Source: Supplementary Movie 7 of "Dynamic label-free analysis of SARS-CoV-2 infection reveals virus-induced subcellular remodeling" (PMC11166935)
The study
The authors use label-free holotomographic microscopy, which maps refractive index, with machine-learning segmentation to follow organelles in living human U2OS cells expressing ACE2. They compare uninfected cells, cells given SARS-CoV-2 (Wuhan or Omicron BA.1) and cells expressing the fusogenic protein Syncytin-1.

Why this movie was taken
It is one of seven representative movies of the uninfected control (label "M", taken to mean mock). Right panel: refractive index signal in grey, no dye. Left panel: the same field with computed masks: nuclei cyan, nucleoli magenta, mitochondria red, lipid droplets green; the white outlines are not in the colour key but should be the cell masks. The colours are software predictions, not fluorescent stains, and can contain errors. Images are 2D maximal projections of 3D volumes (-2 to +6 µm around focus). One image every 12 min; printed clock 00h00 to 35h00, 176 frames. Scale bar 20 µm.

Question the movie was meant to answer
Without virus or induced fusion, how do the cells and their nuclei, nucleoli, mitochondria and lipid droplets look and behave over time in culture?

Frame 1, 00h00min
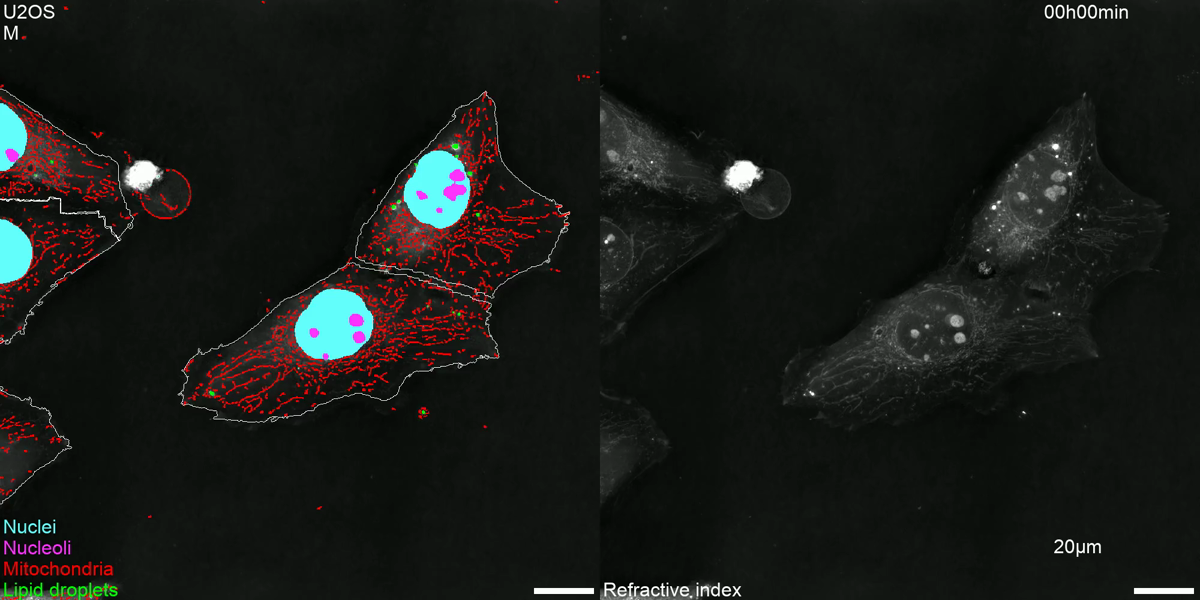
These are U2OS cells, a human osteosarcoma line that spreads and crawls on its substrate, here expressing ACE2, the SARS-CoV-2 receptor. With no virus or fusogen present, each should stay a separate cell, so this control sets the baseline for how cells move, divide and arrange their organelles over 35 hours. Contrast comes from local density: nucleoli, where ribosomes are assembled, are rich in protein and RNA, while lipid droplets store neutral lipid and refract strongly.

The two fully visible cells are in interphase, each flat and well spread, with one smooth oval nucleus holding several compact nucleoli, a sign that ribosome production is probably active. Their mitochondria crowd around the nucleus and extend as threads and short pieces toward the cell ends, most clearly along the length of the lower cell. In other mammalian cells, microtubules and their motors set up this layout. Lipid droplets are few and small, more numerous in the upper cell, suggesting modest lipid storage. The neighbours touch but keep a boundary and their own nuclei, so there is no sign of fusion. The very dense body with a round bleb beside another cell is probably a dying cell or its remnant; the mitochondria called along the bleb's rim are likely a segmentation error.

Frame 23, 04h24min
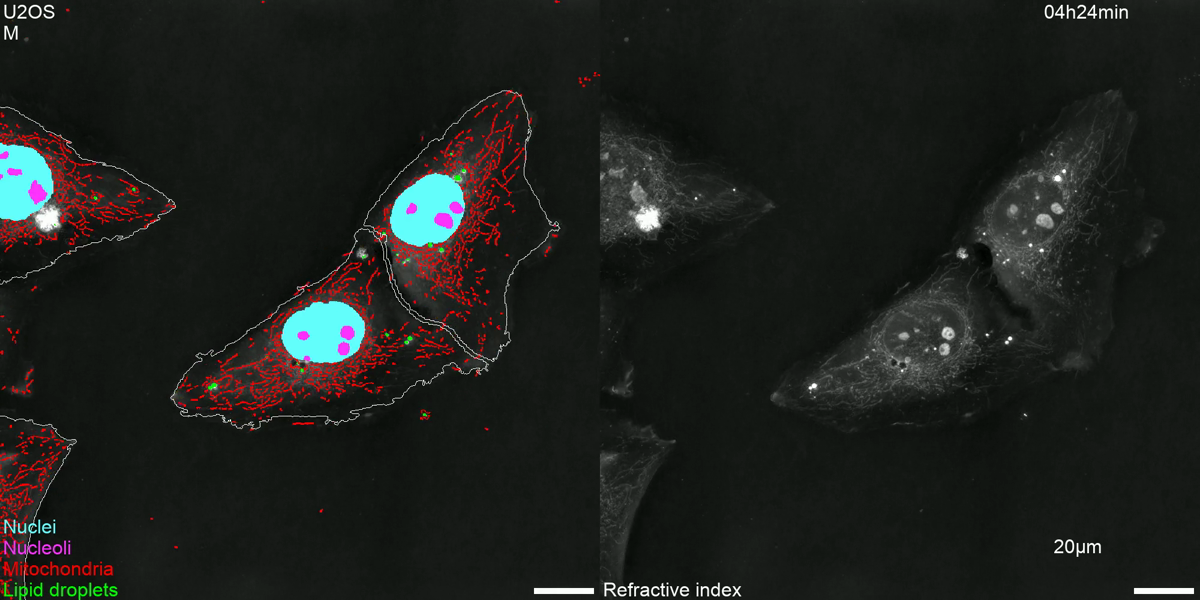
The dying body stays with the upper cell at the field's edge, probably tethered to its surface rather than engulfed. As that cell spreads past it, the dense core comes to lie over the cell's outline and ends beside the nucleus. Its round bleb, however, keeps swinging from one side of the core to another between 12-minute frames. It is lost from view around 2h48 to 3h00 but is back, still round, at 3h12 and 3h24. A bleb that pivots so freely is hard to fit inside a phagosome. It is not seen again after 3h24, so later uptake, or a cell crawling under the body, cannot be excluded in a projection. The "nucleus" briefly called in the bleb is a segmentation error.

The cell below it thinned its shared contact and withdrew, probably by actomyosin contraction and loss of adhesion. In the central pair, a gap opened at the contact, rounded, then narrowed to a slit as the upper cell spread down its partner's flank. Mitochondria now extend into that cell's elongated upper end. Both cells keep separate nuclei and compact nucleoli, with few lipid droplets: they remodel contacts without fusing.

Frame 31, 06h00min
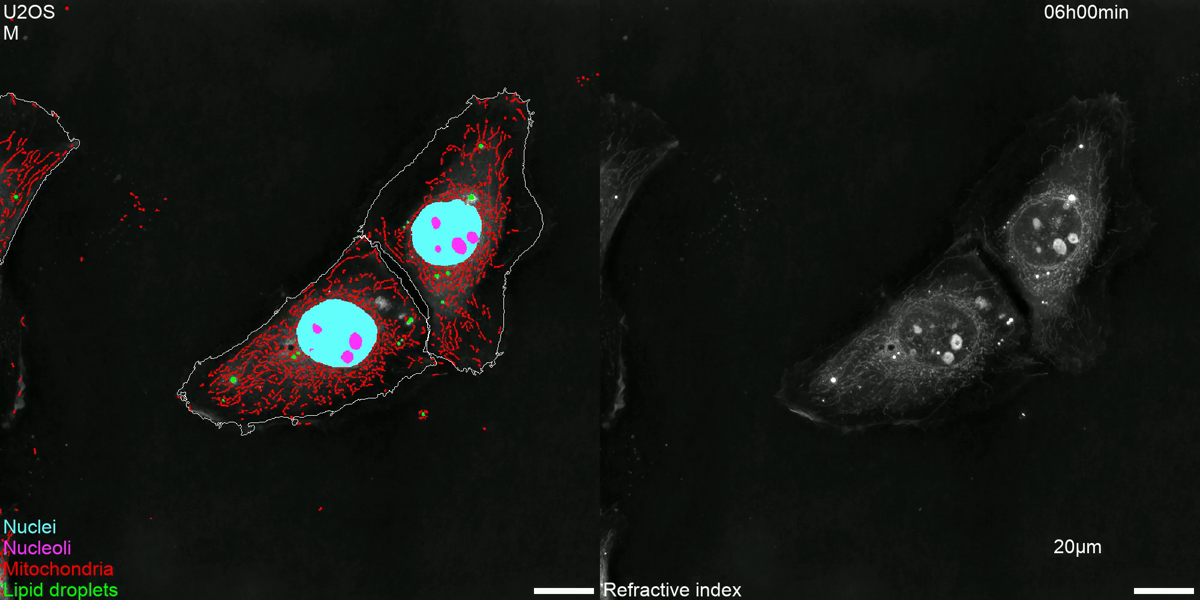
The cell that carried the dense body rounds up abruptly: spread and nucleolated at 4h24, it is a compact, refractile ball 12 minutes later, with fine retraction fibres marking its former footprint, then is out of view by 4h48. Strong cortical contraction with loss of adhesion would do this, and mitotic entry is a good candidate, but with no chromosomes or division in view, detachment or death remains possible. The flat cell entering nearby by 5h48 could be a respreading daughter, the same cell or a neighbour. The tiny "mitochondria" left on bare substrate are residue from the retraction.

The central pair keeps renegotiating its contact. The cleft reopens into a rounded hole by about 5h12, then narrows to a slit as both margins advance, while the upper cell pulls in its side protrusion, probably through a balance of actin-driven protrusion and actomyosin pulling. Nuclei, compact nucleoli and sparse droplets persist, and each cell stays separate.

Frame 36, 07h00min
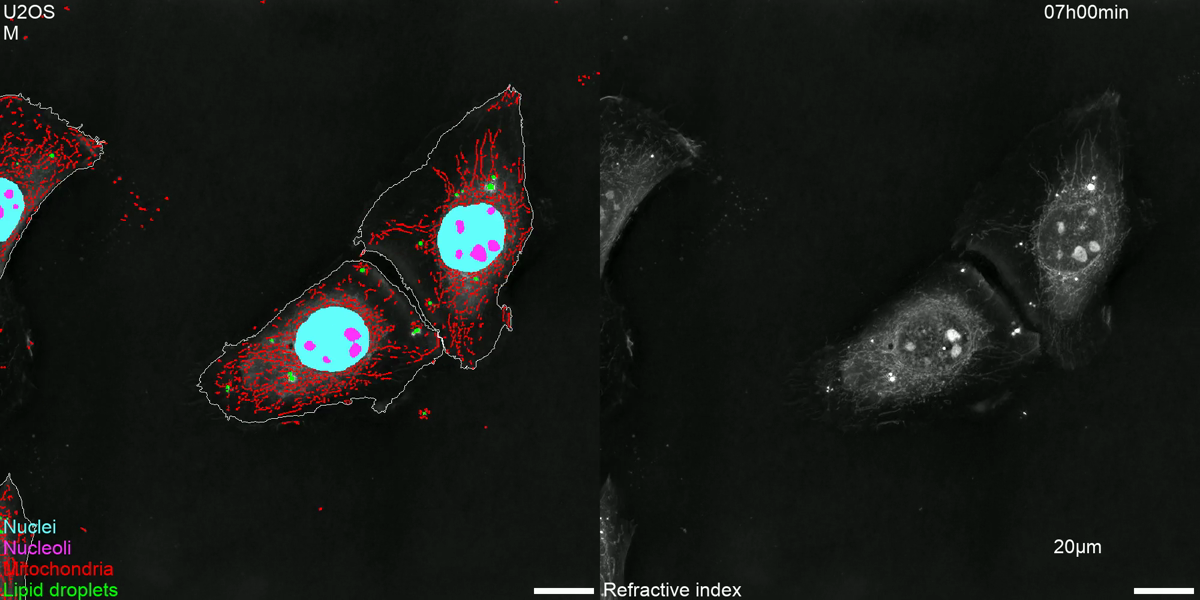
The lower cell abruptly pulls in its far end: its long, pointed tip holds until 6h48, then within 12 minutes shortens and becomes blunt. Its mitochondria, which ran as long threads into that tip, now look shorter and more crowded, while the cell body refracts more strongly, consistent with cytoplasm gathering and thickening as actomyosin contracts and adhesions release. With its nucleus and nucleoli intact, early mitotic rounding is possible but unsupported.

More gradually, the upper cell loses its side lobe and shifts its nucleus about 8 µm away from its partner. Much of its broad lamella is left thin and poor in organelles, with a few mitochondrial threads reaching toward the contact corner, probably along microtubules. The two cells still touch at the ends of the slit, although the lower cell's corner has blunted.

The cell entering at the field's edge advances, bringing in a nucleolated interphase nucleus; its origin stays unresolved.

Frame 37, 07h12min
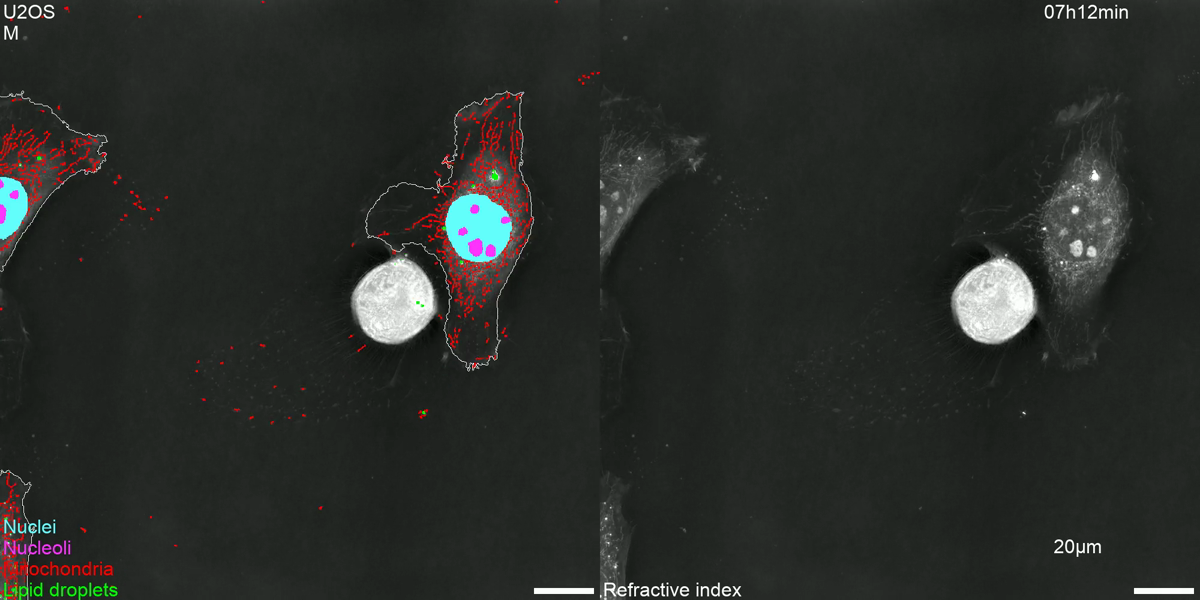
The lower cell of the pair has rounded up completely within 12 minutes, so the retraction of its tip now looks like the start of this event. A flat cell about 80 µm long has become a refractile ball about 27 µm across. Fine retraction fibres radiate from it, and dots of residue mark its former footprint, some miscalled as mitochondria. In other cells entering mitosis, adhesions loosen while cortical actomyosin tension and osmotic pressure make the cell round. The smooth, unblebbed outline and the loss of distinct nucleoli fit that, making mitosis the leading explanation, where my last note called it unsupported. No chromosomes are clearly resolved, so detachment or early death remains possible. If this is mitosis, the nucleus is missing because its envelope and nucleoli have broken down; the missing mitochondrial masks more likely reflect the ball's thickness and brightness, not organelle loss.

The upper cell's broad, thin lamella shrinks to a small lobe near the ball, perhaps because its partner's pull or anchorage was lost. Its nucleus, nucleoli and mitochondrial threads persist, so it stays in interphase, with no sign of fusion.

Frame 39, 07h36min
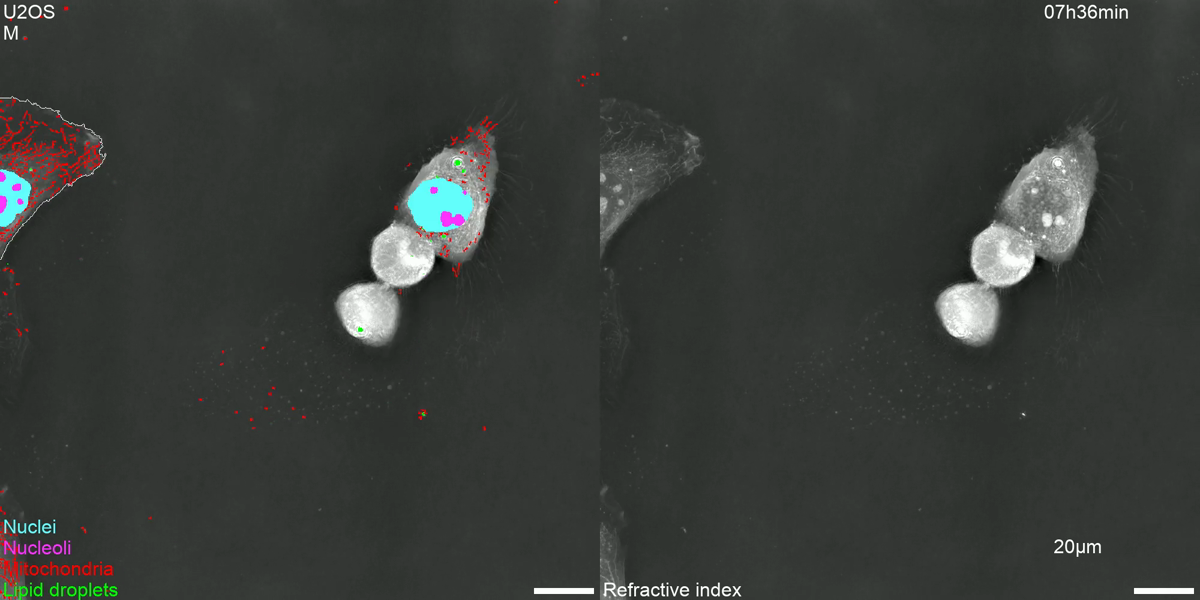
The rounded cell was in mitosis and now divides, which settles the choice between division, detachment and death. It is still a single ball at 7h24, and 12 minutes later it is two balls joined by a narrow neck, so anaphase and furrowing fall mostly within that step. A compact dense band inside the daughter nearer its partner is probably one of the separated chromosome sets; the other daughter's set is less distinct. In animal cells an actomyosin ring makes the cut between them. Each daughter is about 20 µm across, close to what halving the mother's volume predicts. Nuclei are not yet called in either one, and the neck may still connect their cytoplasm.

The upper cell keeps its ends anchored and briefly re-extends its side lamella, then contracts from roughly 90 to 50 µm, leaving retraction fibres, as its nucleus shifts toward the daughters. Its thickened body probably hides many mitochondria from the segmentation. Its partner shortened similarly before rounding, so mitotic entry is plausible, but its nucleus and nucleoli persist, and contraction after lost adhesion could look the same.

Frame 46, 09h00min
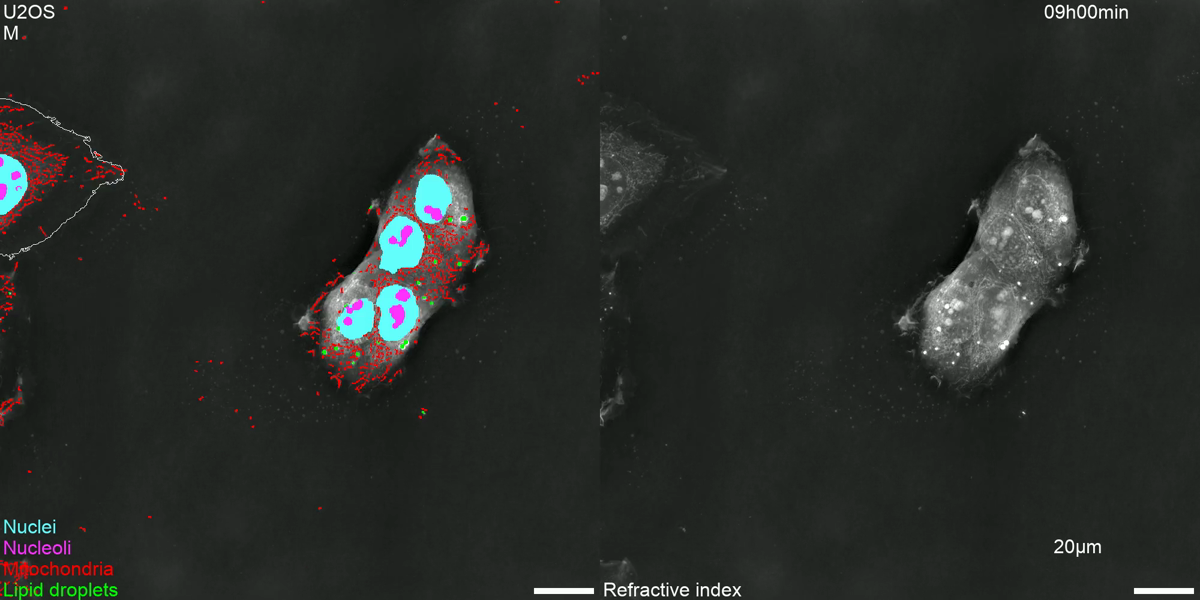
The upper cell was also in mitosis, which settles the doubt in my last note. It goes from flat with nucleoli at 7h36 to a 26 µm ball at 7h48 and is deeply furrowed by 8h00. Dense bands inside its daughters are possibly separating chromosomes. It divides about 24 minutes after its partner; such closeness suggests, but does not prove, that they were sister cells.

All four daughters then exit mitosis together. Ruffling edges appear at their outer margins as they re-adhere and flatten, probably by actin-driven protrusion. Dense nucleolus-like bodies are back in the lower pair by 8h24, and by 9h00 each daughter has a called nucleus with nucleoli, so rRNA synthesis has probably resumed. Short mitochondria become detectable as the cells thin; mitotic fission may have contributed to their shortness.

The tight cluster of four nuclei comes from two divisions, not fusion, and faint seams still separate some daughters. At the field's edge, the interphase cell extends a thin, organelle-poor lamella toward them.

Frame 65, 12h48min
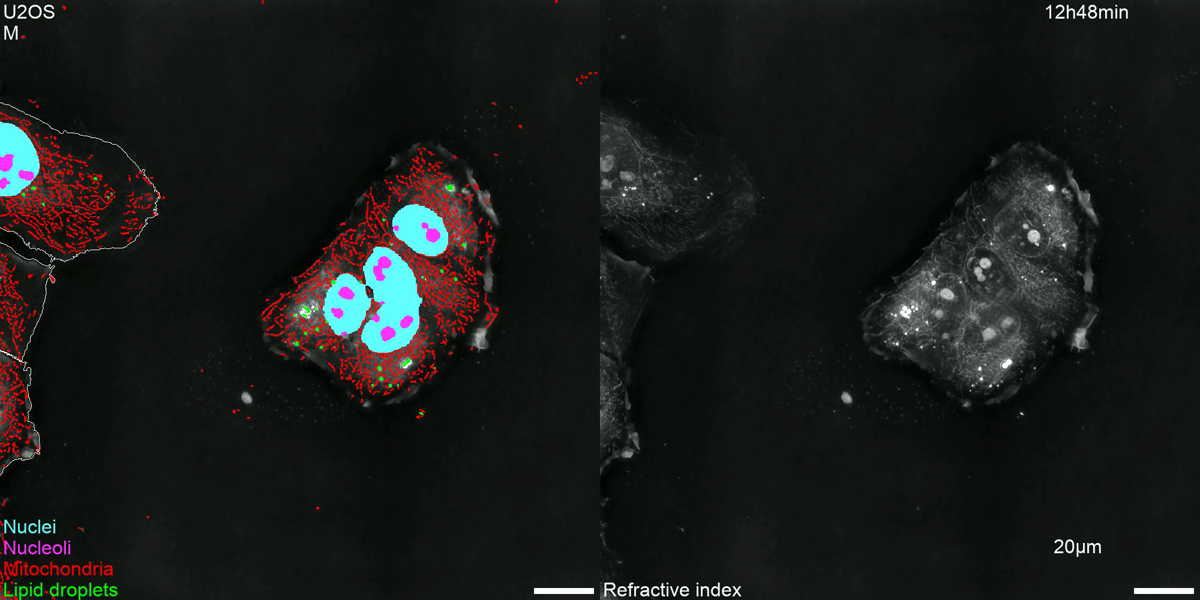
The four daughters have moved into early G1, flattening and spreading while staying together as a cohesive island. Their outer margins advance with dense ruffles, probably driven by actin. One lower daughter pushes out a pointed tip by 10h48 that is broad and blunt by 11h36. As the cells thin, mitochondria are called farther outward, increasingly as threads, probably through transport along microtubules and some fusion, though better detection in thin cytoplasm contributes.

The nuclei enlarge, most clearly in the uppermost daughter (from about 12 × 17 to 15 × 21 µm), as nuclear import and chromatin decondensation, together with flattening, would produce. There, two touching round nucleoli merge into one large body between about 9h48 and 10h12, leaving smaller ones beside it, consistent with the nucleolar coalescence known from early G1.

Four cell territories are outlined from 10h00 to 12h12. Their absence now, and the joined nuclear masks, are probably segmentation lapses: four separate nuclei remain in the refractive-index image, and similarly merged masks at 9h36 later separated. There is no evidence of fusion. At the field's edge, mitochondria fill the interphase cell's once-empty lamella as its nucleus follows.

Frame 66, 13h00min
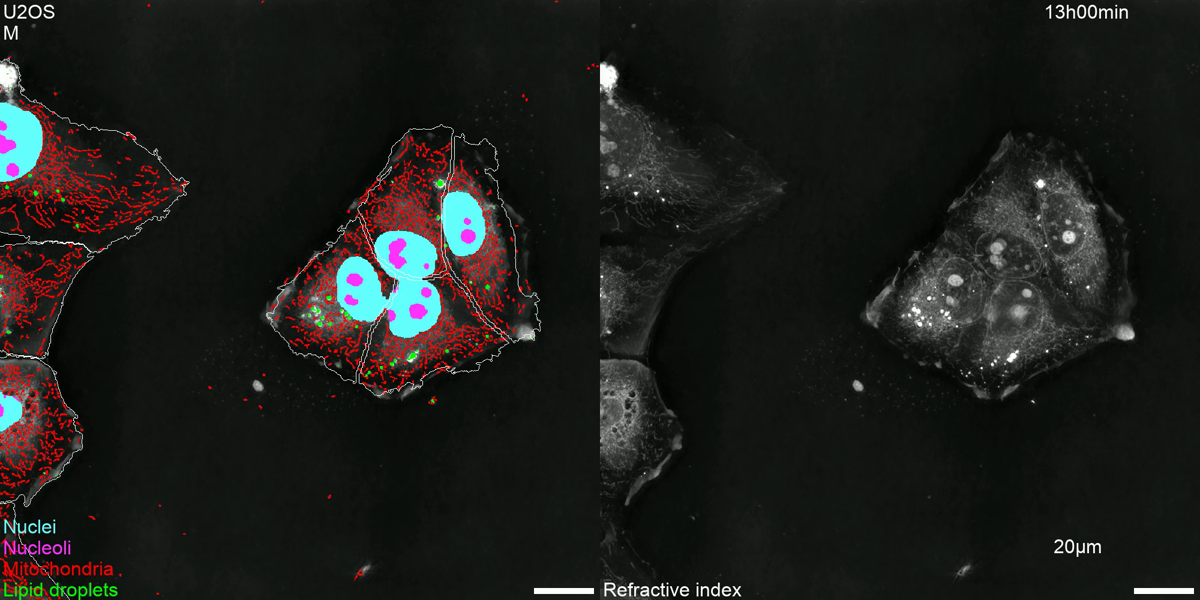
The four daughters rearrange within their island without fusing, but more than 12 minutes has probably passed. The whole field is displaced by about 5 µm and every cell changes at once; two other uninfected movies jump at this same clock time, and in one, a pair of thick, newly rounded cells has become flat with nuclei. An unrecorded pause of perhaps an hour or more is likely, so speeds from this step are unreliable, and clock intervals that span it are minimum ages.

The uppermost daughter has spread outward, carrying its nucleus about 11 µm relative to the substrate and turning it upright, while its neighbour's mitochondria-filled territory now reaches the island's apex; actin-driven protrusion combined with actomyosin or microtubule-motor forces on the nucleus probably does this. The rounded island has become more angular. Four territories, each with one nucleus and compact nucleoli, are outlined again.

The neighbouring interphase cells have advanced, one with long mitochondrial threads toward its tip. A lower neighbour shows dark, round perinuclear spaces, probably fluid-filled vacuoles such as swollen endosomes or macropinosomes. The spiky refractile body beside the upper neighbour looks too small for a mitotic cell, which is about 25 µm here; it resembles the earlier dead-cell remnant.

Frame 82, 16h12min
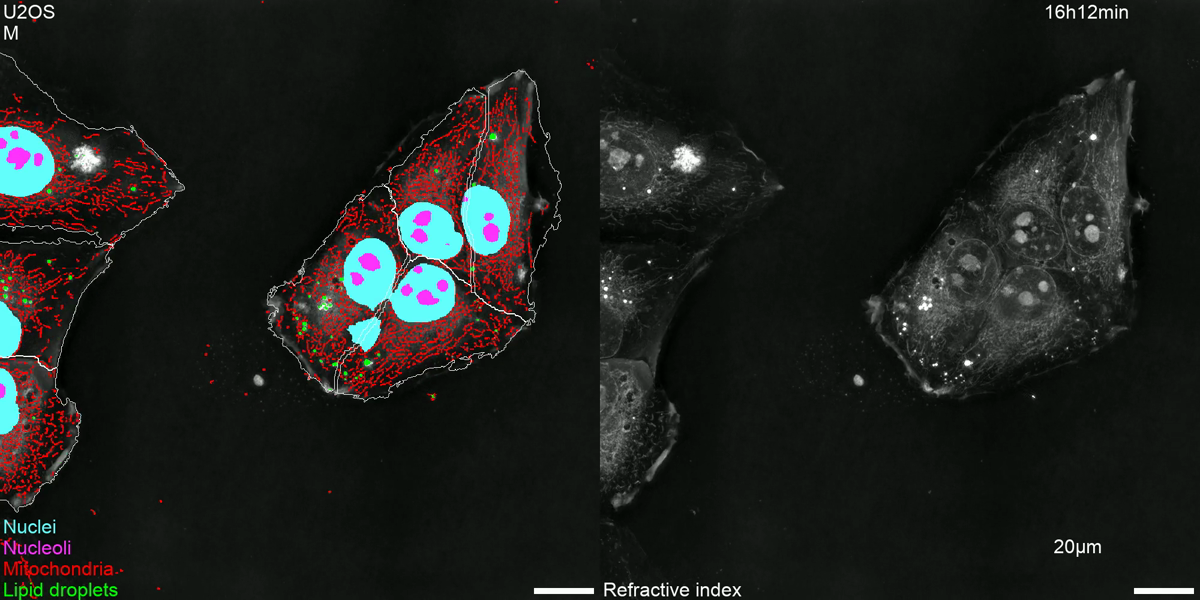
The outermost daughter polarises, drawing the rounded island into a pointed wedge. It first sends up a thin lamella at 14h00, which gathers a dense ruffled tip by 14h36 and ends about 20 µm beyond its old edge. Mitochondria follow, filling the extension as threads along its long axis by 15h36, with a lipid droplet behind them. This order suggests actin-driven protrusion leads and microtubule-based transport supplies it. The nucleus shifts only about 8 µm, and the outer edge straightens, probably under actomyosin tension. The neighbouring daughter then spreads along its flank almost to the tip, so their contact lengthens without fusion. Four nucleolated nuclei persist; the extra anucleolate "nucleus" is a segmentation error.

In the upper neighbour, the refractile body, about 8 µm across, neither divides nor respreads. It moves from beside the nucleus toward the cell's pointed end, and a round bleb hangs from it between about 14h12 and 15h48. It is therefore most likely a dead-cell remnant, perhaps the earlier one, riding on the cell; the projection cannot decide between surface attachment and uptake, but the intact round bleb gives uptake no support. The lower neighbour keeps perinuclear vacuoles, whose sizes and positions change from frame to frame.

